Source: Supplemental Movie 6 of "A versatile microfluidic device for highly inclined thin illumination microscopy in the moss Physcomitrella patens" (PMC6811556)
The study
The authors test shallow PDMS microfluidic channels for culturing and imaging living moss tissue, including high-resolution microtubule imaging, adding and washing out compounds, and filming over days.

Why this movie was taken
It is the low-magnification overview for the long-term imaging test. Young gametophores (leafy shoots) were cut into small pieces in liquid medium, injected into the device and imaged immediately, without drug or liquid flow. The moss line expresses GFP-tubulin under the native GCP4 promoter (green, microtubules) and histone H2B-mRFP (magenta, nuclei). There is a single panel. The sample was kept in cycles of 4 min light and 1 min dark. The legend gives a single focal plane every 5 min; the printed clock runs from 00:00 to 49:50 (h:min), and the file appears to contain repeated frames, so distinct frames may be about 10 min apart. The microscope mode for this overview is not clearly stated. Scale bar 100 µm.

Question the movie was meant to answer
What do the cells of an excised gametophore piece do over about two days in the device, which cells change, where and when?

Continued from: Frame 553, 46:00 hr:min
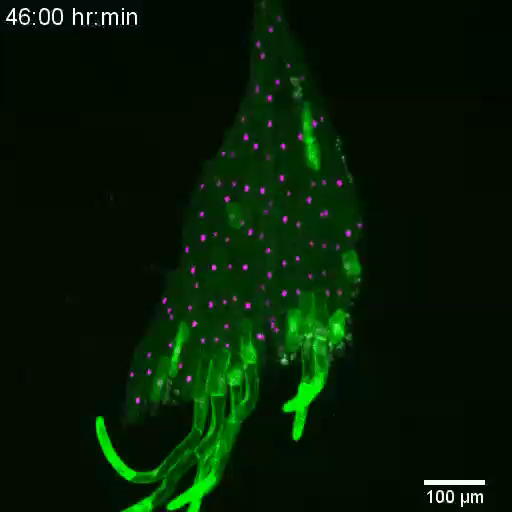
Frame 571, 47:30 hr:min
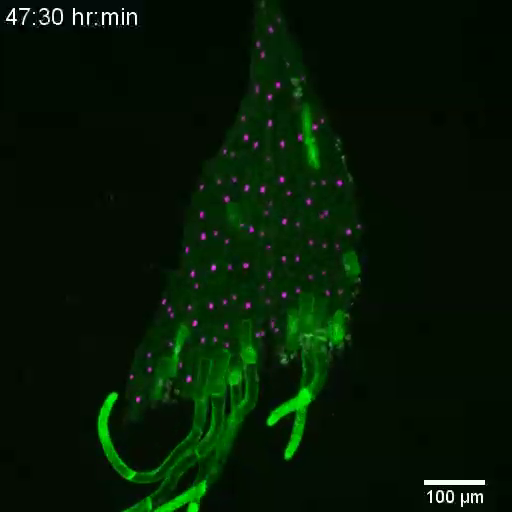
The filament tip cells are mostly in the growth phase between divisions. The leading tip cell adds about 45–50 µm, near 30 µm/h, while its rear GFP-tubulin boundary stays put. No new boundary appears in it, as expected only two hours after its last division. Its apex curls back toward the blade while others keep their headings, so asymmetric wall addition in this cell is likelier than a cue shared by all. Nearer the midrib, a filament gains a sharp rear wall at about 46:20; its tip has grown out of view.

The two shorter-corner tips each extend about 35–40 µm and separate into two arms that cross near the wall of the first. With two stalks behind them, this strongly favours crossing filaments over a branch.

Behind the cut, some parent cells show clearer outlines, with compact bright GFP-tubulin masses persisting in two, probably cytoplasm around nuclei. The mid-blade cell stays at nearly twice its surroundings, so its activation is sustained although its outline softens, and it does not grow out. Nor do cells at the tip gap and side margin.

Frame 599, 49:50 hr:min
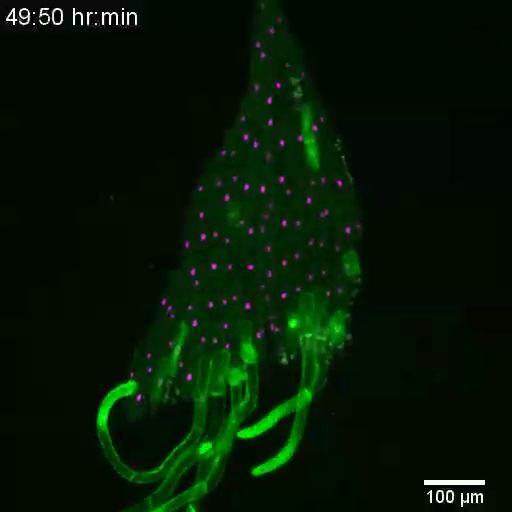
The filament apical cells are late in another growth phase, and cells behind them reactivate. The two shorter-corner tips add roughly 55–60 µm, about 25 µm/h, with GFP-tubulin dense near the tips and paler behind, as vacuole probably fills the rear. Both now bend toward the longer-corner side, so I dismissed a shared cue too readily. The curled leading tip covers most of its new distance by about 48:30, then nearly stalls at the leaf edge. Contact may hinder it, though it could be growing out of focus. Its rear boundary stays put and no new wall is clear.

In a trailing filament cell, GFP-tubulin gathers beside a cross wall from about 48:40, fills a rounded bulge by 49:20, and condenses into a sharp oblique body by 49:50, probably the division that founds a side branch. Next to the emerged shorter-corner cells, an activated cell that never grew out draws its signal into a round spot from 49:25 to 49:50, as the tip-gap cell did before dividing, so it may be entering mitosis in place. Most blade cells stay quiescent to the end. Those at the tip gap, side margin and mid-blade stay bright but never grow out.

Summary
The excised leaf behaves as mostly quiescent differentiated cells, a few of which regain stem-cell behaviour near damage. For about 29 h no cell grows out or recognisably divides; nuclei only reposition, while the cut rim slowly gains a grainy signal in both channels, probably from dead or dying cells (19:30). GFP-tubulin rises locally behind the cut, faintly by 16 h and clearly by 20:30, and spreads along the wound by 26:50 with enlarged nuclei, probably through higher tubulin expression and denser cytoplasm. Four longer-corner cells bulge at 29–32 h and tip-grow, carrying cytoplasm forward while vacuole probably fills their rears. Meanwhile the cell beside the tip gap divides in place at 30–31:20. Three outgrowths divide at 35–36 h and the fourth near 38:50; later rounds, five to seven hours apart, leave a dense apical cell and pale trailing cells. Tip growth rises from 17–18 to 25–30 µm/h. Shorter-corner cells enter the dead rim by 37:30 and form long filaments by 49:50. Most blade cells never change.

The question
Selected wound-facing cells become tip-growing filament cells, while most of the blade stays quiescent. The movie answers clearly where and when: no outgrowth at 00:00, 08:00 or 19:30, activation by 26:50, outgrowth by 33:10, and two groups of basal filaments at 41:50 and 49:50. Cells beside the tip gap and side margin, and one in mid-blade, also activate but never grow out. It answers only partly how the cells change. Spindle-like GFP-tubulin bodies, separating H2B signals and new walls show divisions, but chromosomes are not resolved and strong GFP-tubulin obscures many filament nuclei. Filament identity remains uncertain: transverse walls suggest chloronema, fast growth and long cells caulonema. One leaf without controls cannot show cause.

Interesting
1. The tip-gap cell divides without ever growing out, whereas all six emerging cells grow out hours before their first wall. Division and tip growth are therefore separable. In isolated cells tip growth usually came first (85 of 91, PMC5432521), while a cell in the companion high-magnification movie divides at 25:30–25:40 and bulges only about six hours later. I am confident of the events, not of what sets the order. Adding and washing out a replication inhibitor in the device would test it.

2. Cells at the side margin and in mid-blade keep high GFP-tubulin without outgrowth. Reprogramming leaf cells are known to hold back their neighbours after partial activation (PMC5432521), but here dead tissue or neighbours may simply block emergence. The pattern is clear, the cause uncertain. Laser-ablating single neighbours in lines carrying stem-cell and cell-cycle reporters would test this.

3. Late GFP-tubulin condensations appear in a trailing filament cell, where they fill a rounded bulge, and in an activated shorter-corner cell that had not grown out (49:50). The first probably founds a side branch and the second resembles the tip-gap cell before division, but the movie ends first. Longer filming in z-stacks, with cell-cycle and polarity markers, would show whether they divide.

